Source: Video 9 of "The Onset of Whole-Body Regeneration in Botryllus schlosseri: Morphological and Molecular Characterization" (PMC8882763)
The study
The authors remove all zooids (adult individuals) and their buds from colonies of this colonial tunicate by microsurgery, then follow the early response with time-lapse filming, microscopy, dyes, colony fusions and RNA sequencing.

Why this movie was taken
It is one of several close-ups of areas where regeneration occurred or was expected; the same area was later fixed and examined by confocal microscopy. It is a single view, digitally enlarged from a film of the colony on glass in filtered seawater at 18 °C. No fluorescent marker is used; colours are those of the photographs. The tunic is the soft shared matrix of the colony; ampullae are the blind tips of its blood vessels. The red arrowhead marks an ampulla; the white circle marks an area of interest. Photographs were taken every 5 min, from surgery to about 22 h afterwards. No scale bar or clock is visible in the two frames seen.

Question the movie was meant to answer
What happens to the tunic, the ampullae and any other tissue near the cut edge after surgery?

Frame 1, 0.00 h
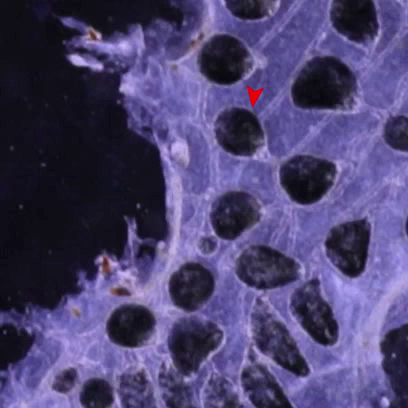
The tissue is a *Botryllus* colony stripped of its zooids and buds, leaving the shared tunic and the blood vessels inside it. The tunic is a cellulose-rich matrix with scattered cells. The dark rounded or pear-shaped bodies are ampullae, epithelial sacs at the blind ends of vessels, and several taper to a pale tip that seems to join one of the thin lines crossing the matrix, probably narrow vessels. Their dark, mottled contents are probably packed blood cells, many of them pigmented.

In an intact colony, zooid hearts drive most of the blood flow, helped by contracting ampullae. With the hearts gone, any flow must come from the vessels and ampullae, and in *B. schlosseri* ampullar pumping is known to keep blood moving after such surgery (PMC8675491). The film tests whether this remnant can close its wound, rearrange its vessels and perhaps start a new body. In *Botrylloides* new bodies arise from circulating cells inside vessels; for *B. schlosseri* the source is disputed, and one study saw regrowth only from bud tissue left behind (PMC8675491).

The wound is still fresh: frayed tunic with pigmented scraps borders the empty space, although one stretch is already a smooth, dense band. The ampullae near the cut, including the marked one, are plump and separately spaced, so these vessel ends appear to have kept their contents. One still cannot show whether they are contracting, and no bud is recognizable.

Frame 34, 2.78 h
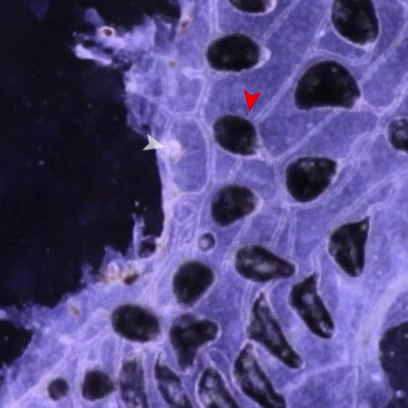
The ampullae near the wound are tightening while the wound stays open. Most of those near the cut, including the marked one, have become about 10 to 20% smaller in outline and darker, and several are narrower; one triangular ampulla is now deeply indented. The largest ones deeper in the tunic barely change, so the response is strongest beside the injury. Their epithelial walls, which are contractile in *B. schlosseri* (PMC4173039), have probably drawn in around the packed blood cells and pushed some fluid into the vessels. The known ampullar beat takes about a minute and a half (PMC9720745), so frames 5 min apart show net shrinkage, not its rhythm.

Paired walls with pale lumens outline a connected network with a small loop beside the cut. They are already faintly present at the start and sharpen within minutes, mainly as the focus settles, so this supports reading the thin lines as vessels but does not show them opening.

The tunic is not yet retracting: the smooth margin bows slightly outward in the first hour, while only some frayed tags draw in. The dense band becomes less distinct, and the pigmented scraps near the lower margin lose colour, probably as damaged cells break down. A pale body at the margin, now marked by a second arrowhead, rounds up; it could be a vessel stump or a cell clump, and nothing yet identifies it as a bud.

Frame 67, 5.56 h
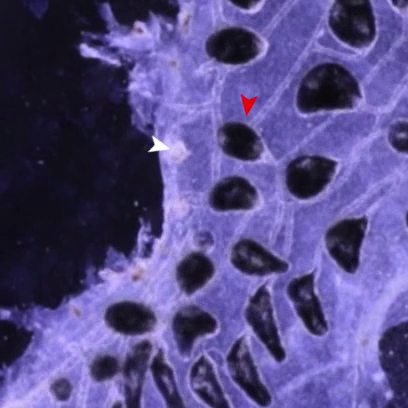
The ampullae near the cut keep shrinking beside a wound that is still open. The marked one loses about another sixth of its outline, as do several near the lower margin, leaving it more than a quarter smaller than at the start, while the largest deeper ones barely change. Their walls are probably still squeezing fluid inward; blood may also be draining into vessels out of view. The upright ampullae near the lower margin meanwhile shift toward the wound, some by about half an ampulla's diameter, and begin to close up behind the oval one.

The vessel network is straightening rather than disappearing. The channel between the marked ampulla and the cut begins as a curve with side branches toward the margin and becomes a straighter run. Its lower branch persists, blurring only for a few frames as the interval ends, and the small loop fades gradually. The marked ampulla and its lower neighbour move toward each other, closing nearly a quarter of their spacing, and the neighbour flattens. Shortening vessels or contracting tunic between them could pull them together.

The small ringed body's interior turns from pale to dark as an ampulla nears it; its identity is unclear. The pale body at the margin persists, and a second, fainter patch lies where the lower branch meets the margin, perhaps cells gathered at a vessel end. Neither shows the layered vesicle expected of a bud.

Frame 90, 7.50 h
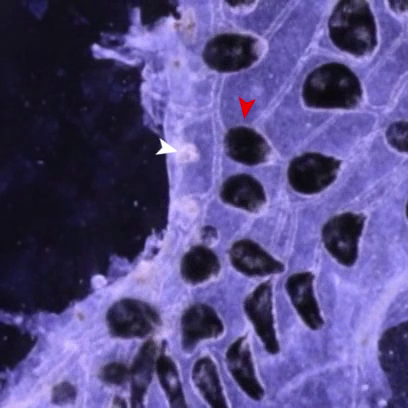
The cut tunic is contracting, carrying its vessels with it, so the edge is retreating rather than growing across the gap. The smooth margin, its pale body and the marked ampulla shift inward together, and the open gap in view enlarges by about 9% in 2 h, while several ampullae deeper behind the lower margin drift toward the wound. Tissue between them is therefore being compacted, perhaps by contractile cells in the tunic or by shortening vessels; the film cannot separate the two. The fringe also draws in and partly compacts.

The marginal vessels stay in place as this happens: the lower branch still links the straightened channel to the second pale patch. Both pale bodies now look rounder, with a faint rim, and could be retracting vessel ends or cell clusters; a layered bud wall is still not resolved.

Ampullae respond individually. The early shrinkage ends and the marked ampulla begins to fill again, by about a tenth. The one nearest the lower margin swells and becomes less dense, the indented one fills out, and another clears its pale tip, suggesting that fluid and blood cells are still being redistributed without zooid hearts.

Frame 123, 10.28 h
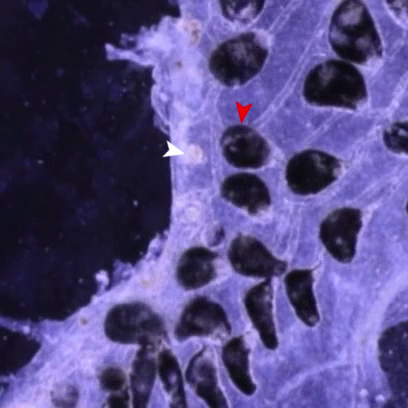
The vessel remnant is refilling several ampullae while the torn tunic keeps contracting. The marked ampulla and its lower neighbour each enlarge by nearly a fifth, the ampulla nearest the upper fringe swells from an oval to a rounder, mottled sac, and the formerly indented one broadens into a dome. Their less uniform contents suggest that fluid has loosened the packed blood cells, reversing much of the early shrinkage. The response remains local: the ampulla beside the small ringed body develops a pale inner side, as if its dark cells had shifted toward the wound or its wall had changed shape.

The wound edge keeps retreating, at a little over half its earlier pace and most clearly at the torn corners, where the fringe is drawn into the tunic. The marked ampulla no longer follows; it rounds up and edges toward the cut. The strip between them narrows and its channel and side branches become fainter, probably through compression or partial collapse, although focus could contribute.

The second pale body now shows a clearer ring, consistent with a vessel end or a hollow cell cluster. That alone does not make it a bud.

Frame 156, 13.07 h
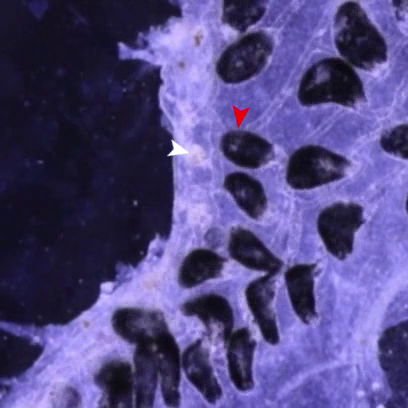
The ampullae are now changing shape one by one, each on its own schedule, while contraction of the torn tunic slows. The dome-shaped ampulla near the lower margin steadily becomes a hook as its dark contents withdraw from the underside, and a pale stalk clears below it between two neighbours. Its wall has probably contracted unevenly, or its packed cells have shifted, exposing the neck where it joins its vessel. Beside it, two upright ampullae press up against the oval one at the margin until their outlines merge into one dark group.

The marked ampulla loosens and swells until about 12 h, then tightens into a denser, flatter oval, and its lower neighbour narrows. The ampulla near the upper fringe elongates and lightens. These slow changes over hours fit blood cells and fluid moving in and out; they are far too slow to be the ampullar beat.

The fringe draws in further, but the smooth margin barely moves and the gap stays open. The small ringed body alternates between pale and dark, perhaps with changing contents or focus. Both pale bodies blur and the second loses its clear ring, weakening the case for a hollow cluster.

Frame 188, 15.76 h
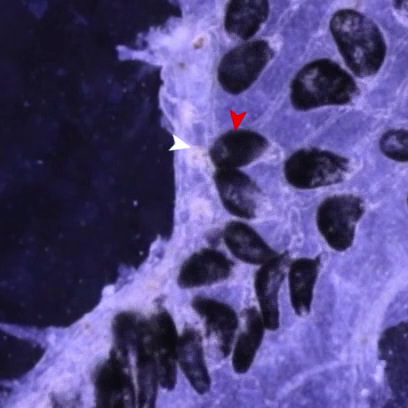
The ampullae nearest the cut are now advancing through the tunic toward a margin that has almost stopped moving, so tunic contraction is no longer simply carrying them. From about 14 h, the marked ampulla and its lower neighbour extend their wound-facing ends, and they come into contact by about 15 h. Dark contents stay packed in those ends while the inland necks turn paler. Fluid pressure and uneven wall contraction probably drive the extension; in other *B. schlosseri* wounds, vessel stumps and new ampullae grow along the cut edge (PMC4173039).

The neighbouring ampulla also moves onto the small ringed body, which loses its ring and becomes a dark smudge at its tip. It may be covered, compressed or out of focus.

The hooked ampulla refills into a wedge, showing that its withdrawal was reversible. Near the lower margin, upright ampullae push up beside the oval one until it is lost in a packed, dark row. Among the deeper ampullae, a vessel's paired walls become clearer and wavier, perhaps because it has gone slack. The gap stays open, and neither pale body shows a layered bud wall.

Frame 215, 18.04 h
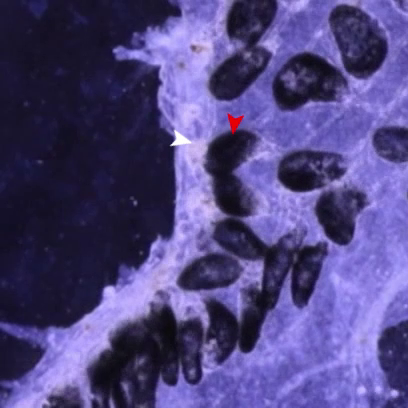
The ampullae nearest the wound keep pressing toward a margin that barely moves, while a group behind them slides along the wound. The marked ampulla bends into a crescent and its contact with its lower neighbour broadens until their dark contents look continuous. They may only be pressed together or overlapping, because fusion cannot be resolved. The ampulla by the upper fringe also lengthens toward the cut, and a deeper one bulges that way and becomes bean-shaped as its contents loosen.

The upright ampullae behind the lower margin slide neck first, roughly parallel to the cut, so their distance from it hardly changes, and a mottled neck emerges from one. The wavy vessel beside them loses its clear outline, so it may have shortened and pulled them toward their vessel junction, although defocus could also hide it. Nearer the lower margin, the wedge-shaped ampulla draws back inland.

The second pale body loses its outline as dark speckles appear over it and its ampulla nears, and small rounded outlines appear in the marginal strip. They could be tunic or blood cells, or small vessel profiles. The gap remains open.

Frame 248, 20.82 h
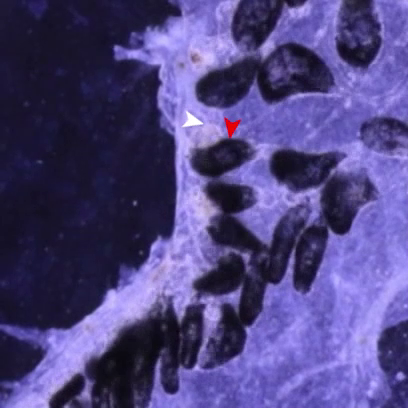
The ampullae nearest the wound are separating again while still reaching toward the margin, which shows that their contact was temporary. From about 19 h, the joint between the marked ampulla and its lower neighbour narrows, and it parts at about 20.5 h. Each becomes a distinct sac with its own inland neck, so they had been pressed together or overlapping, not fused. The marked ampulla's tip makes its largest advance here and now lies only about half as far from the margin as at 13 h.

The pale body emerges beside the marked ampulla's tip as a larger, rounder patch, probably uncovered as the ampulla swings away. A similar patch stays bright at the neighbour's tip. Both could be cell aggregates, but no layered bud wall is visible.

By the upper fringe, the bean-shaped ampulla fills into a dome and meets its neighbour, while a vessel wall beneath it sharpens. The upright ampullae keep sliding neck first along the wound, now faster. The second ampulla below the separated pair bends and pulls its tip back from the cut, probably drawn by shortening vessels. The margin stays still and the gap open.

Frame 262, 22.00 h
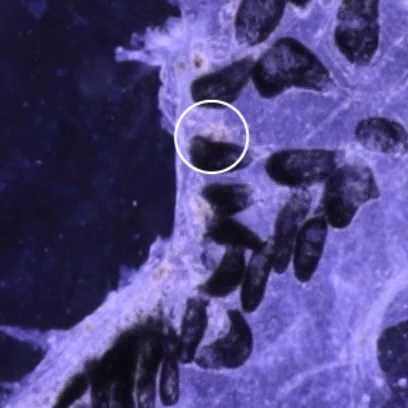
The ampullae nearest the wound are still exchanging contents and changing shape as the film ends, with the margin still and the gap open. The marked ampulla bends into a wedge, its tip toward the cut, and hollows along the side beneath the circled pale patch. That patch, followed by the second arrowhead until the circle replaces it, loses its round outline and becomes irregular and speckled, which fits a loose cell cluster better than a smooth-walled vesicle. No bud is resolved; the circle shows the authors' interest, not an identification.

The neighbour presses against the ampulla below it again, so these contacts keep forming and breaking. The next one down curves upright, and a faint rounded compartment clears on its wound-facing side, possibly an emptied lobe or an adjoining vessel. One lower ampulla becomes a crescent as its dark contents leave one side, and it moves further from the cut.

The upright group keeps sliding neck first along the wound, its blind tips trailing, while a deeper ampulla lengthens and fills toward its neck. This steady drift over hours fits continued shortening of the vessels they hang from, though a pull from the tunic cannot be excluded.

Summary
The remnant is a shared tunic carrying epithelial vessels that end in ampullae packed with dark, probably blood, cells. Without zooid hearts, its movements must come from vessels, ampullae and tunic, though 5 min sampling cannot resolve an ampullar beat of about a minute and a half (PMC9720745).

Until about 5.6 h the ampullae near the cut shrank and darkened, the marked one by more than a quarter, while large deeper ones barely changed. A vessel network beside the margin straightened. From about 5 h the torn tunic drew back and compacted, carrying vessels with it; the marginal channel then faded. Retraction slowed by 13 h as ampullae refilled and reshaped individually, probably by moving fluid and cells.

From about 14 h the marked ampulla and its neighbour advanced toward a nearly still margin. They touched by about 15 h and separated at about 20.5 h. Upright ampullae behind them slid steadily along the wound, and others drew back inland. At 22 h the gap was open and no bud was recognizable.

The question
The movie answers partly. For the tunic the answer is clear: after no net retreat in the first hours, the frayed edge retracts and compacts (about 5 to 13 h), enlarging the gap in view by about a quarter, then holds (to 22.00 h) without bridging it. For the ampullae it is also clear: they shrink early (0.00 to 5.56 h), refill and reshape, and crowd toward the cut, with the marked one halving its distance to the margin between 13 and 21 h. Contraction and fluid movement are inferred causes.

For other tissue it is unclear. Pale patches persist near the margin, and the one the authors follow is circled at the end, but none shows a layered bud wall. Regeneration here is neither demonstrated nor excluded; whether *B. schlosseri* can rebuild a body from vessels alone is itself disputed (PMC8675491). The confocal images must decide.

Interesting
First, ampullae advance after tunic retraction stops. This could be a switch from passive carriage to active spreading. I am confident of the sequence, less so of the cause. Tracking tunic landmarks beside ampullae, with and without a myosin inhibitor, would separate active extension from tissue drag.

Second, the lower ampullae become crowded behind the margin, mainly because upright ones, already elongated at 0.00 h, move toward the wound and pack against the oval ones. The area they cover there roughly doubles between 2.8 and 18 h. This could be vascular remodelling that concentrates blood cells near the wound, or simple compaction. The crowding is certain, its function a guess. Labelled vessel walls and blood cells, imaged in three dimensions, would show whether cells accumulate or only pack together.

Third, pale patches stay close to the ampullae that advance to the margin. In the study's Video 8 a similarly tracked pale body also ends in a circle, as irregular pale material beside ampullae, so the association recurs. They could be aggregates of tunic or blood cells, or early regenerating tissue; I have low confidence in any identity. Nuclear and actin staining with a proliferation label, after tracking the same patches, would distinguish these.

